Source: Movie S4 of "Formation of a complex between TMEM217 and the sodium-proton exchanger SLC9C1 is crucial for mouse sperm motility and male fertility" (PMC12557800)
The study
The authors made knockout (KO) mice lacking most of the coding region of Tmem217, a previously uncharacterised gene expressed mainly in the testis and encoding a transmembrane protein. They examine the sperm and fertility of KO males and compare them with wild type.

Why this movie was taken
It is part of the basic description of KO sperm. Mature sperm from the cauda epididymis of Tmem217 KO mice were filmed after 120 min in capacitation medium; the caption mentions no added drug. Companion movies show wild-type sperm at 10 and 120 min and KO sperm at 10 min. Single panel, greyscale, sperm bright on a dark background; no fluorescent marker is described, and the exact optics are not given in the main text. Recorded at 50 frames per second and played at 20 (1/2.5 speed); 234 frames, about 4.7 s of real time if every recorded frame was kept. No clock or scale bar is visible in the frames supplied.

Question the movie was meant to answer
What are the shape and movement of Tmem217 KO sperm after 120 min of incubation?

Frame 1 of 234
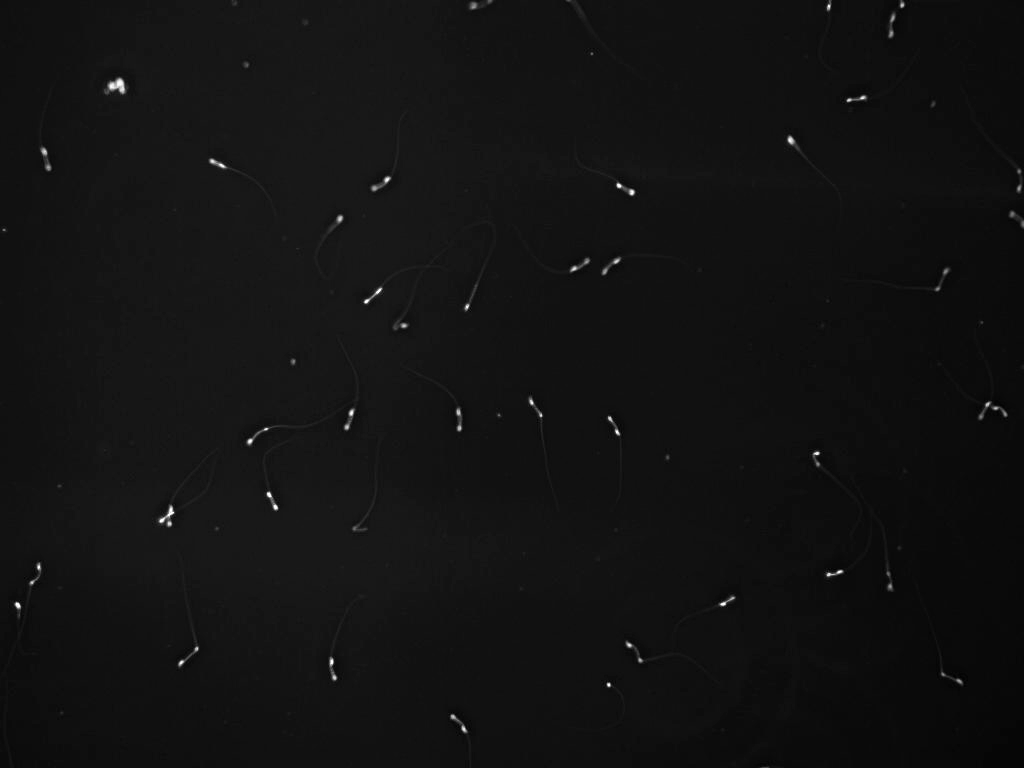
These are mature mouse sperm, each a head carrying a flagellum. Dynein motors slide the axoneme's microtubules to bend the tail; mitochondria wrap the midpiece, while the longer principal piece has a fibrous sheath with glycolytic enzymes, and the annulus marks their junction. In normal sperm, bicarbonate and calcium stimulate soluble adenylyl cyclase, and cAMP and PKA sustain beating. Over roughly two hours of capacitation, many cells become hyperactivated, with deep, asymmetric bends that depend on CatSper calcium entry. The movie tests which of these behaviours sperm still show without TMEM217.

At 120 min the knockout cells have heads and long tails, so gross flagellar assembly has occurred. Many are abnormally angled: a short bright segment, probably head plus midpiece, meets a thinner, dimmer tail at a kink, near a right angle in several cells and close to a hairpin in a few. From the proportions, I place the kink near the annulus. The bright spot there could be a retained cytoplasmic droplet or extra scattering from the bend. Other sperm are straighter or gently curved, so the defect varies. The sperm lie mostly apart, with a few overlapping, so clumping does not explain the bends. A single frame cannot separate a fixed kink from a passing beat, nor show whether they swim.

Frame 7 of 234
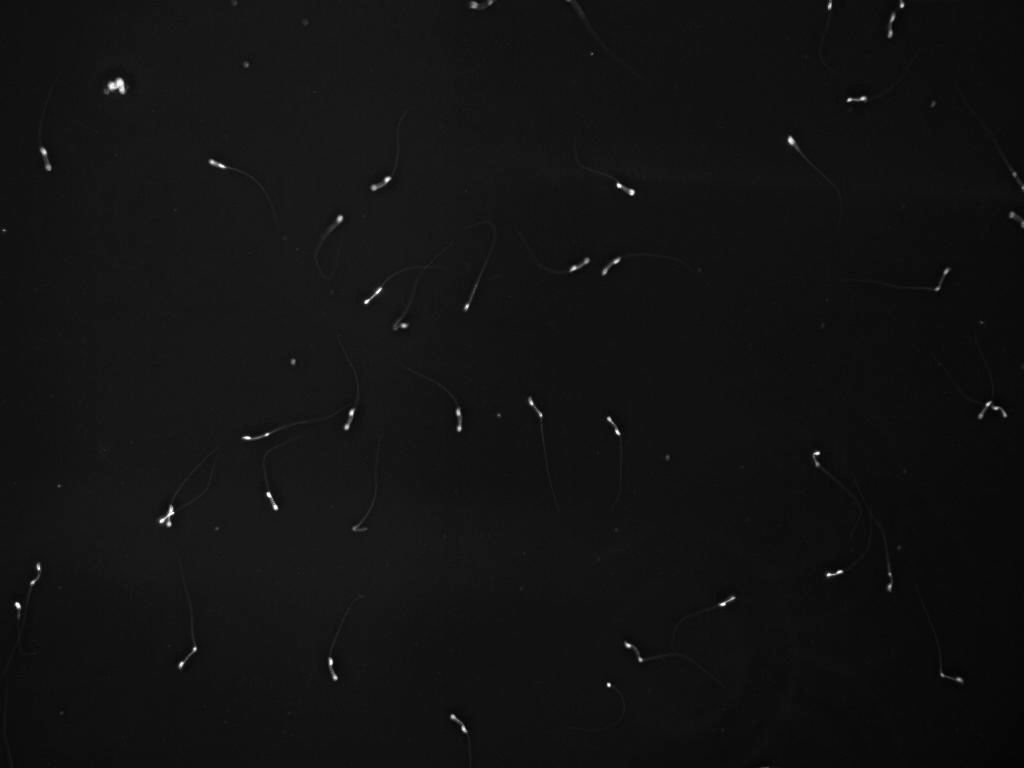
Most of these knockout sperm make little or no flagellar movement over about 0.12 s, long enough for a vigorously beating mouse sperm to go through much or all of a beat cycle. Their heads stay put, their tail curves barely change and most angled cells keep their kinks, favouring held bends over passing waves, though the interval is short.

A few flagella are active. In a left-centre cell, the head and midpiece rock briefly, then swing by roughly 30° while the curved proximal tail straightens. Most of that swing takes 0.08 s, so a full beat at this speed could run near 6 Hz. A lower-right cell curls its front to one side within about 0.1 s and begins to release it, and a kinked cell at the right edge largely opens its angle within 0.04 s. Their neighbours do not shift with them, so dynein-driven sliding is more likely than fluid flow. Some axonemes therefore still have ATP and working motors; the quiet cells could be weakly activated, energy-depleted, mechanically locked or dead, which these frames cannot distinguish.

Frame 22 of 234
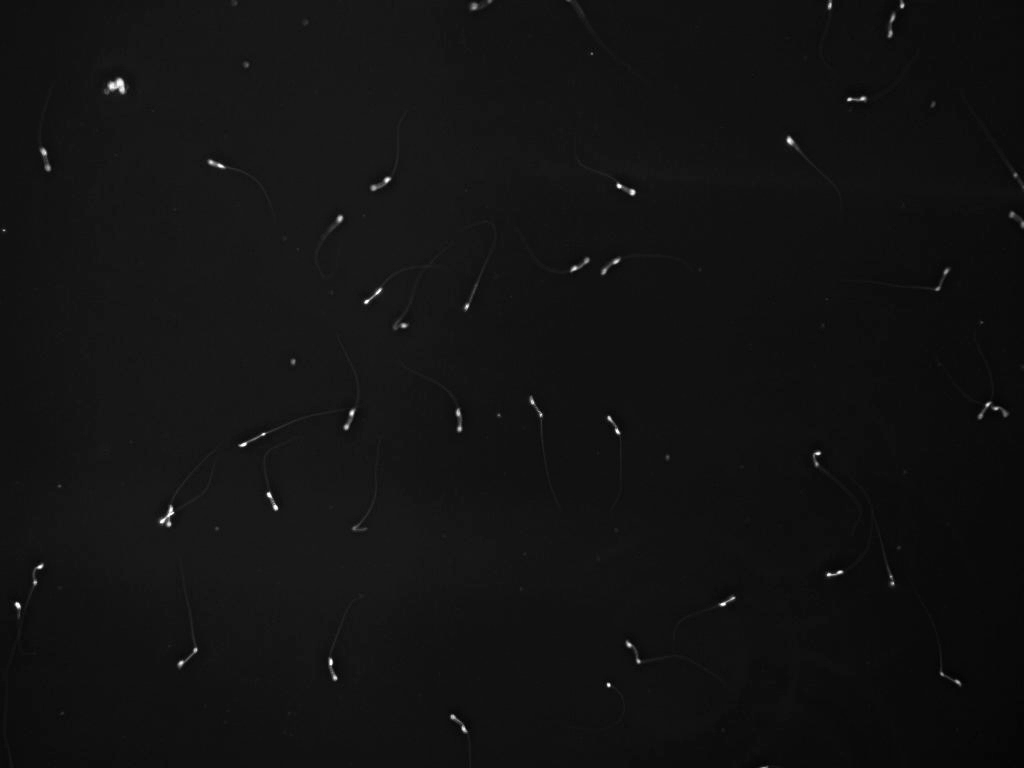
A few of these knockout sperm are beating, but without visible swimming. The left-centre cell swings its head and midpiece back into a hook within about 0.06 s, keeps that one-sided bend for another 0.1 s while flexing quickly in and out of it, then straightens within 0.04 s. The quick flexes peak about 0.04 s apart, close to the limit of 50 frames per second, so their true rate cannot be read. Dynein activity in this axoneme therefore varies fast, on top of a bend that favours one side.

The lower-right cell makes the widest beat: its front stays curled one way until about 0.1 s, swings to the other side by 0.2 s and is back by 0.3 s, a cycle of roughly 4-5 Hz. The left-edge cell also flexes and straightens its midpiece, so the junction region is not rigid in every cell. None of them clearly progresses; the tails may be stuck, or the bends may not travel as effective waves. Most others remain nearly still, including several sharply kinked ones, which hold their angles over 0.3 s. This strengthens the case for sustained bends, with motility varying between cells.

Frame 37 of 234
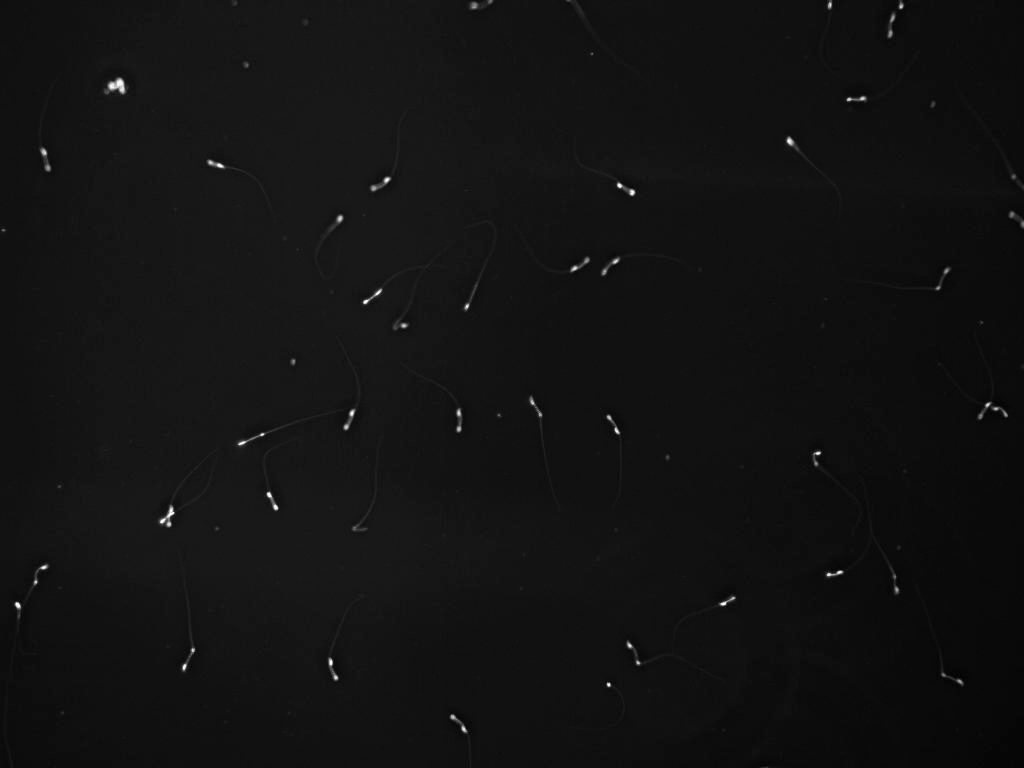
The beating knockout sperm keep different and partly irregular rhythms, and the kink is flexible in some of them. The left-centre cell hooks its midpiece within about 0.06 s, slackens, hooks again 0.06 s later and is straight by about 0.14 s; it then makes one slight flex and stays almost straight. Every bend goes to the same side, so its dynein seems to act in one-sided pulses rather than alternating evenly, perhaps because activation or ATP supply is marginal.

A kinked cell near the lower left rocks its front by 5-10° between successive frames, and partway through opens its junction by about 15° while its tail keeps much the same line. This bend is thus not rigidly locked, though it remains angled. The lower-right cell reverses its front bend several times, a full cycle taking about 0.15-0.2 s. None of these cells clearly advances, so their bends produce little net thrust or their tails are stuck. Most others, including the hairpin cells, keep their bends.

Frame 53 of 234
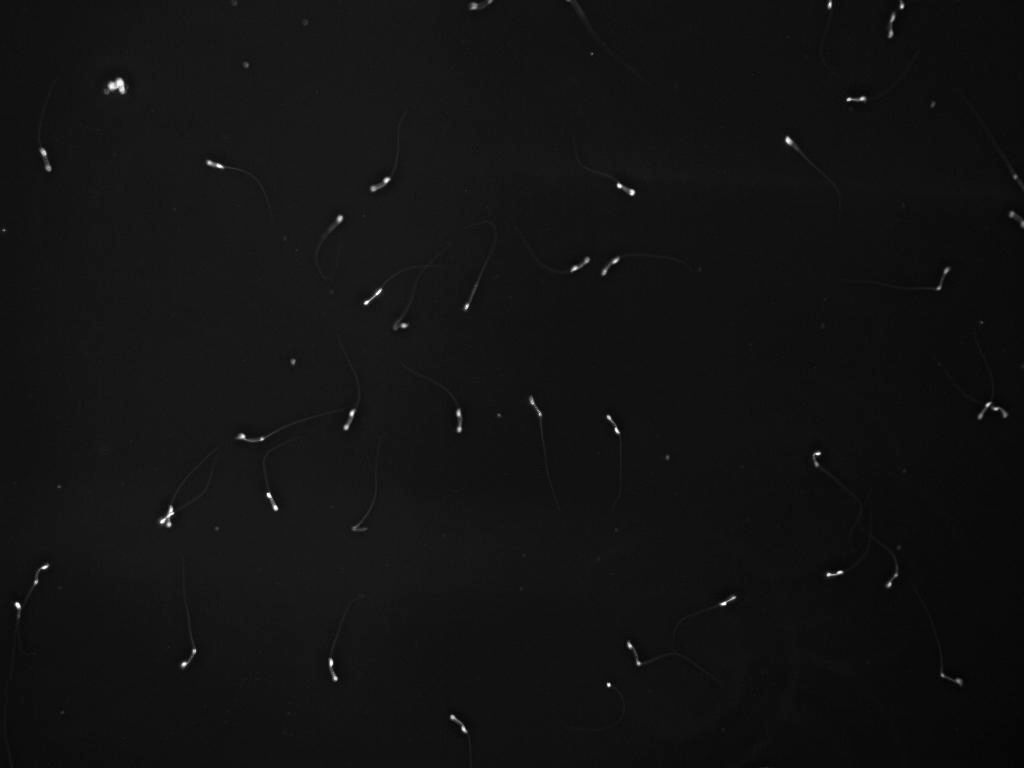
The active knockout sperm bend around postures they already hold, and two of them now also bend to the opposite side. The left-centre cell flexes slightly, straightens, then curls its midpiece into a shallow hook within about 0.04 s, this time on the side opposite to its earlier hooks. Bending in both directions means opposing dynein groups can both work here, unless the cell has rolled over. The tail beyond the junction hardly shifts, so little of the bend travels into the principal piece; poor propagation there or a tail stuck to the glass could explain this.

In the lower-right cell, the front stays curled one way for about 0.1 s, then swings by roughly 80° to the other side while the proximal tail curves too, so activity is not confined to the midpiece in every cell. The lower-left kinked cell closes by about 10° on average and keeps rocking by 5-10° between frames; its kink is a lasting bias on which dynein superimposes a fast, small beat. None clearly advances, and most neighbours stay still.

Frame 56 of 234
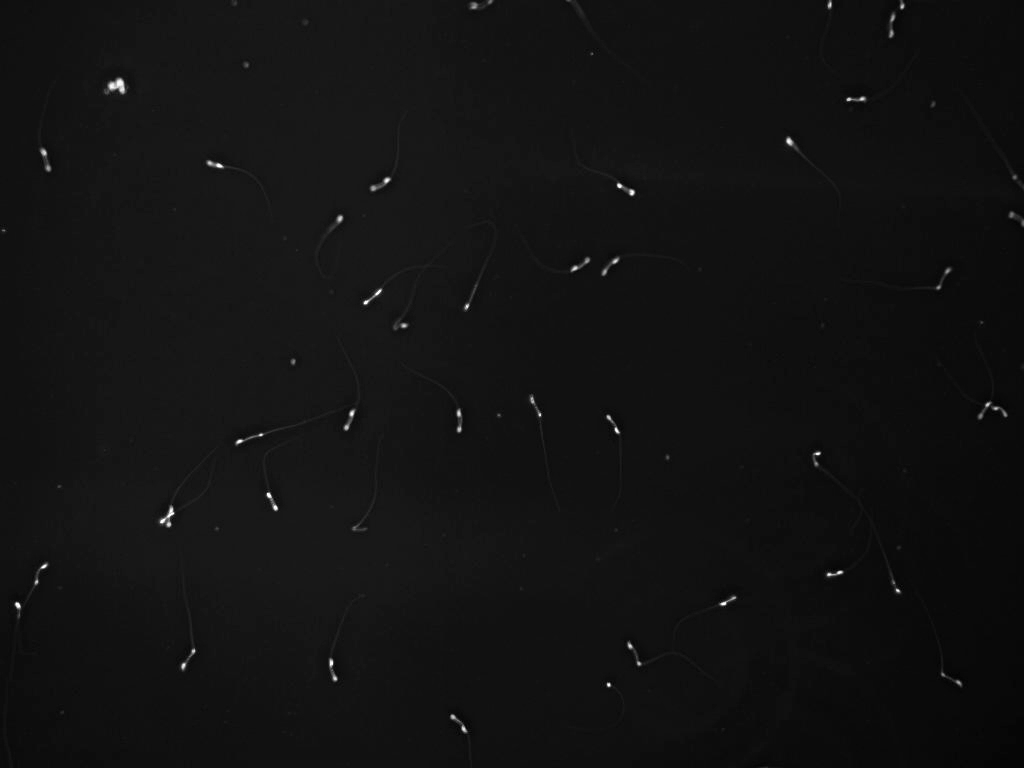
The two most active knockout sperm straighten very quickly, so even these weakly beating flagella can release a bend at speeds expected of normal beating. The left-centre cell loses its midpiece hook within about 0.02 s and then stays straight. Dynein on the opposite side of the axoneme could pull it straight, or the stiff outer dense fibres could spring back once the motors let go; the pause afterwards slightly favours recoil.

In the lower-right cell, the front segment swings first, by roughly 60° and mostly within 0.02 s, while the proximal tail is still curved. The tail then straightens over the next 0.04 s. This base-to-tip order suggests that bending can pass the midpiece-tail junction in this cell, although passive straightening could look similar. Its head moves outward as the flagellum unbends, which is not evidence of swimming. The other kinked and hooked cells largely hold their shape.

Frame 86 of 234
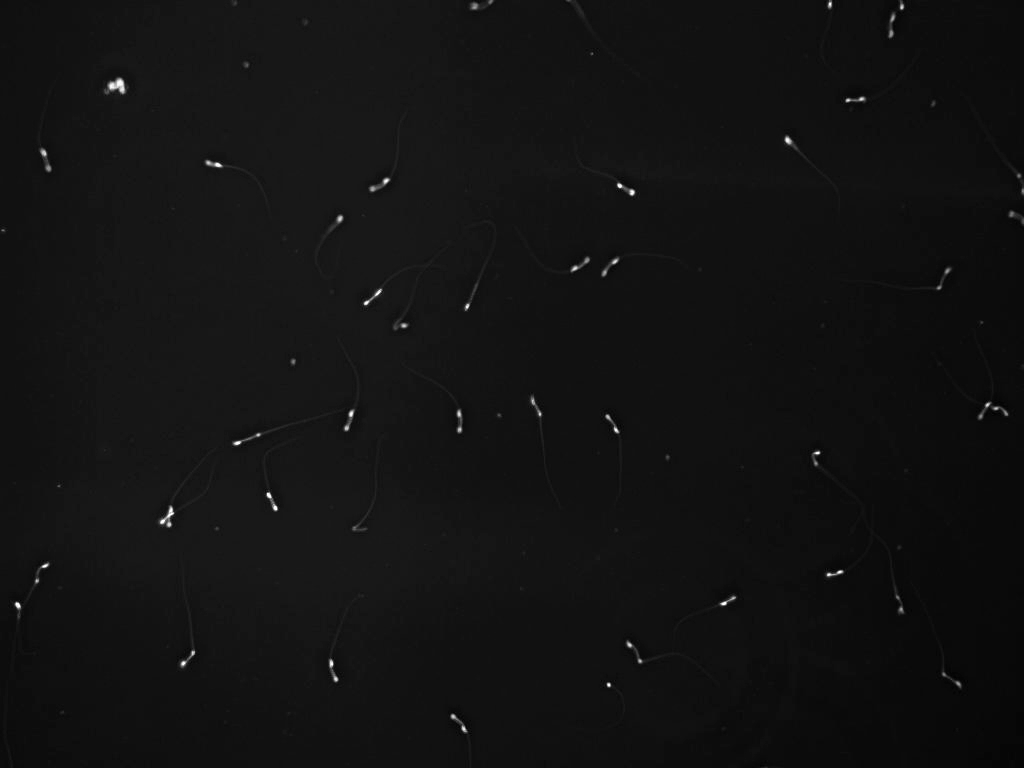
One knockout sperm, the lower-right cell, now makes slow forward progress. Over 0.6 s its front segment swings repeatedly from side to side, and midway the front and proximal tail curve in opposite directions, as expected if dynein activity forms successive bends that pass the midpiece-tail junction. The head ends farther forward by roughly the length of head plus midpiece, and the junction advances nearly as far, so unbending alone cannot explain the shift. Beating in this cell therefore probably produces some thrust, revising my earlier view that no active cell advances.

The left-centre cell hooks its midpiece again by about 0.1 s and goes in and out of that hook several times, with peaks about 0.06-0.1 s apart, until it straightens near 0.4 s. It then curls to the opposite side for about 0.06 s and straightens once more, without advancing. Its dynein thus keeps a fast beat going for long stretches, and the favoured side changes, though little of the bend reaches the tail. The lower-left cell keeps rocking about its kink. Most others hold their shape and position, so useful motility is rare here, but loss of TMEM217 has not abolished it in every cell.

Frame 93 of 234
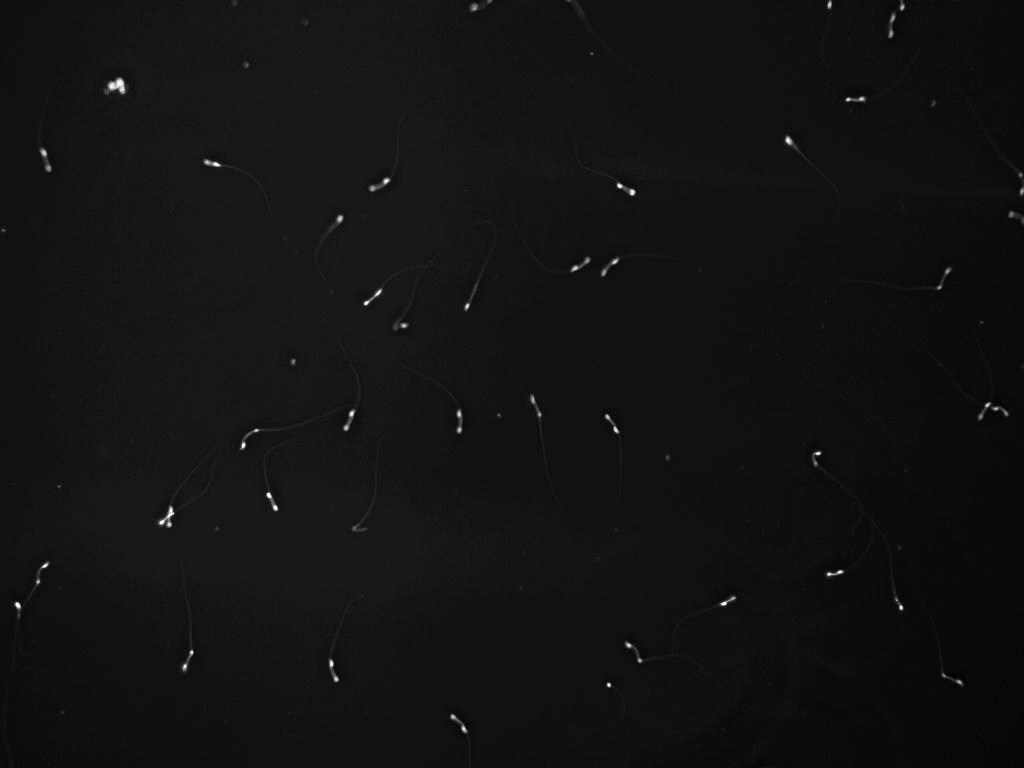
The left-centre knockout sperm starts another bout of beating, this time with some bending in the tail too. It stays nearly straight for about 0.08 s, then curls its midpiece into a hook over the next 0.06 s, so its dynein switches on again after a pause. As the hook forms, the junction shifts sideways slightly and the proximal tail takes a shallow curve of opposite sense. This could be the start of a reverse bend, but known counterbends in sperm also arise passively: sliding forced at one end of the axoneme is carried along it through elastic links. Mechanical coupling across the junction therefore seems at least partly intact, which softens my earlier view that the tail hardly responds. The head swings without net advance.

The lower-left cell keeps rocking by 5-10° about its kink, with no lasting change. The lower-right cell gains no further ground over this interval, so its progress is slow or intermittent. Most others remain still.

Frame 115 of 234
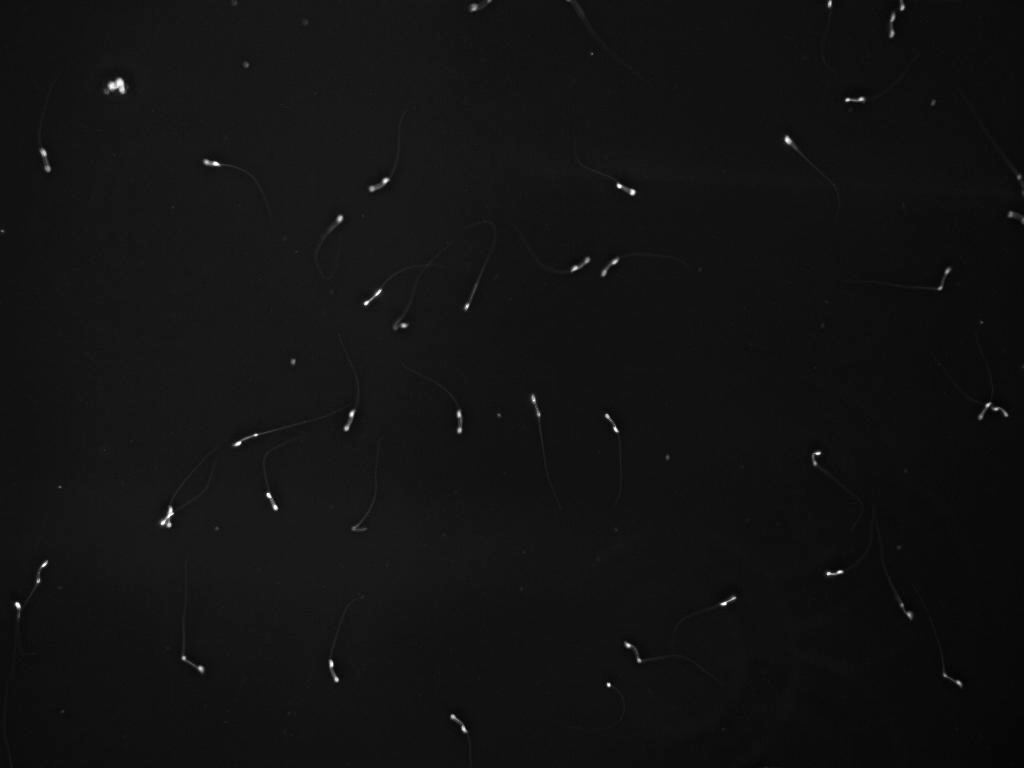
The lower-left knockout sperm reverses its midpiece-tail bend, so this angle is neither rigid nor limited to one side. Its front segment holds for nearly 0.08 s, lines up with the tail by 0.14 s, then bends about 55° the other way by 0.22 s, a swing of roughly 80°. This corrects my view that dynein merely rocks this cell around a lasting one-sided kink. The tail curves during the fast swing, then straightens while the new bend persists for about 0.2 s, still rocking by 5-10° between frames. Dynein is thus active during the hold; the large switch is delayed, or the bend catches mechanically at an unusually compliant junction.

The left-centre cell releases its hook within about 0.04 s, hooks the same side again by 0.1 s and flexes in and out of that hook, the excursions shrinking until it is nearly straight again. Its beat therefore fades around a one-sided bend rather than letting go in a single slow relaxation. The lower-right cell moves head and junction forward by about half a front-segment length, so it is gaining ground again. Most other sperm keep their shape and position.

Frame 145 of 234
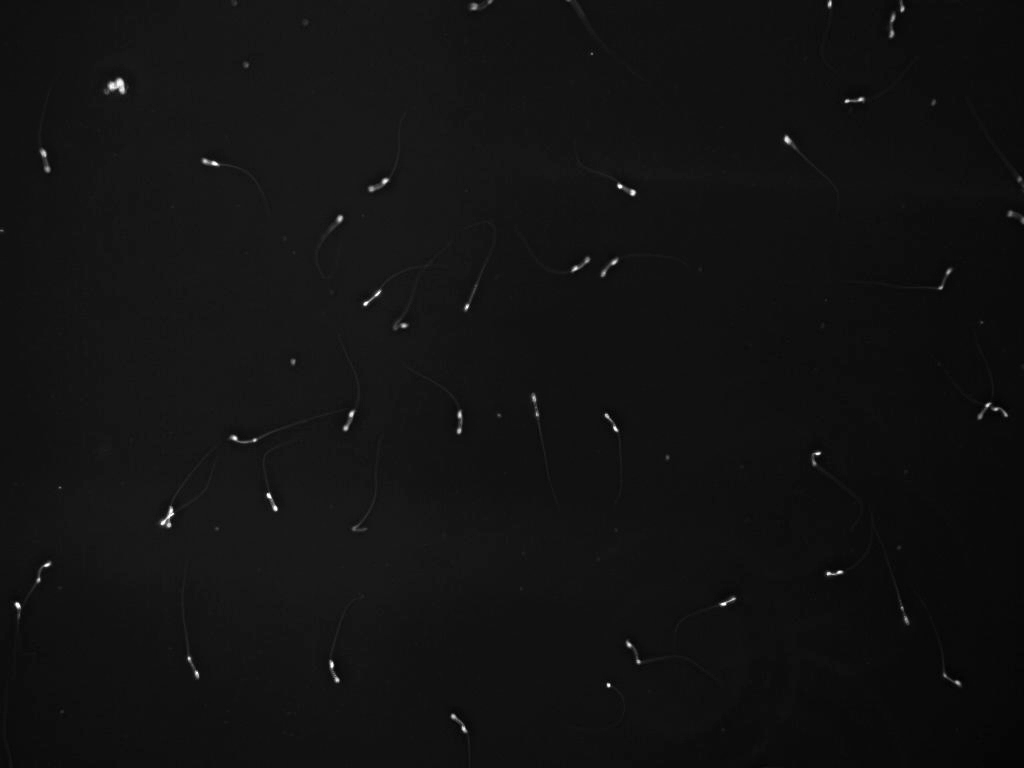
The active knockout sperm combine slow changes of side with fast flexing. The lower-left cell keeps its reversed midpiece-tail bend of about 55° for another 0.4 s, rocking by 5-10° throughout, so it has lasted over 0.6 s in all. It then opens to within about 20° of straight, while the proximal tail takes on a shallow curve. Because the small beat never stops, the slow step is probably the switch between opposing dynein groups, or escape from a mechanically favoured bend, rather than motors falling silent.

The left-centre cell crosses to the opposite side and hooks its midpiece again and again, each hook forming in about 0.02-0.06 s with peaks roughly 0.1 s apart, about 9 Hz. Between some hooks it swings slightly past straight, so opposing dyneins probably alternate, with one side favoured. Its tail curves the opposite way to each hook, supporting mechanical coupling across the junction, by an active wave or a passive counterbend. The lower-right cell keeps flicking its front, with shrinking excursions. A central sperm with a shallow kink slowly straightens, too slowly to notice from frame to frame. None clearly advances, and most others hold their shape.

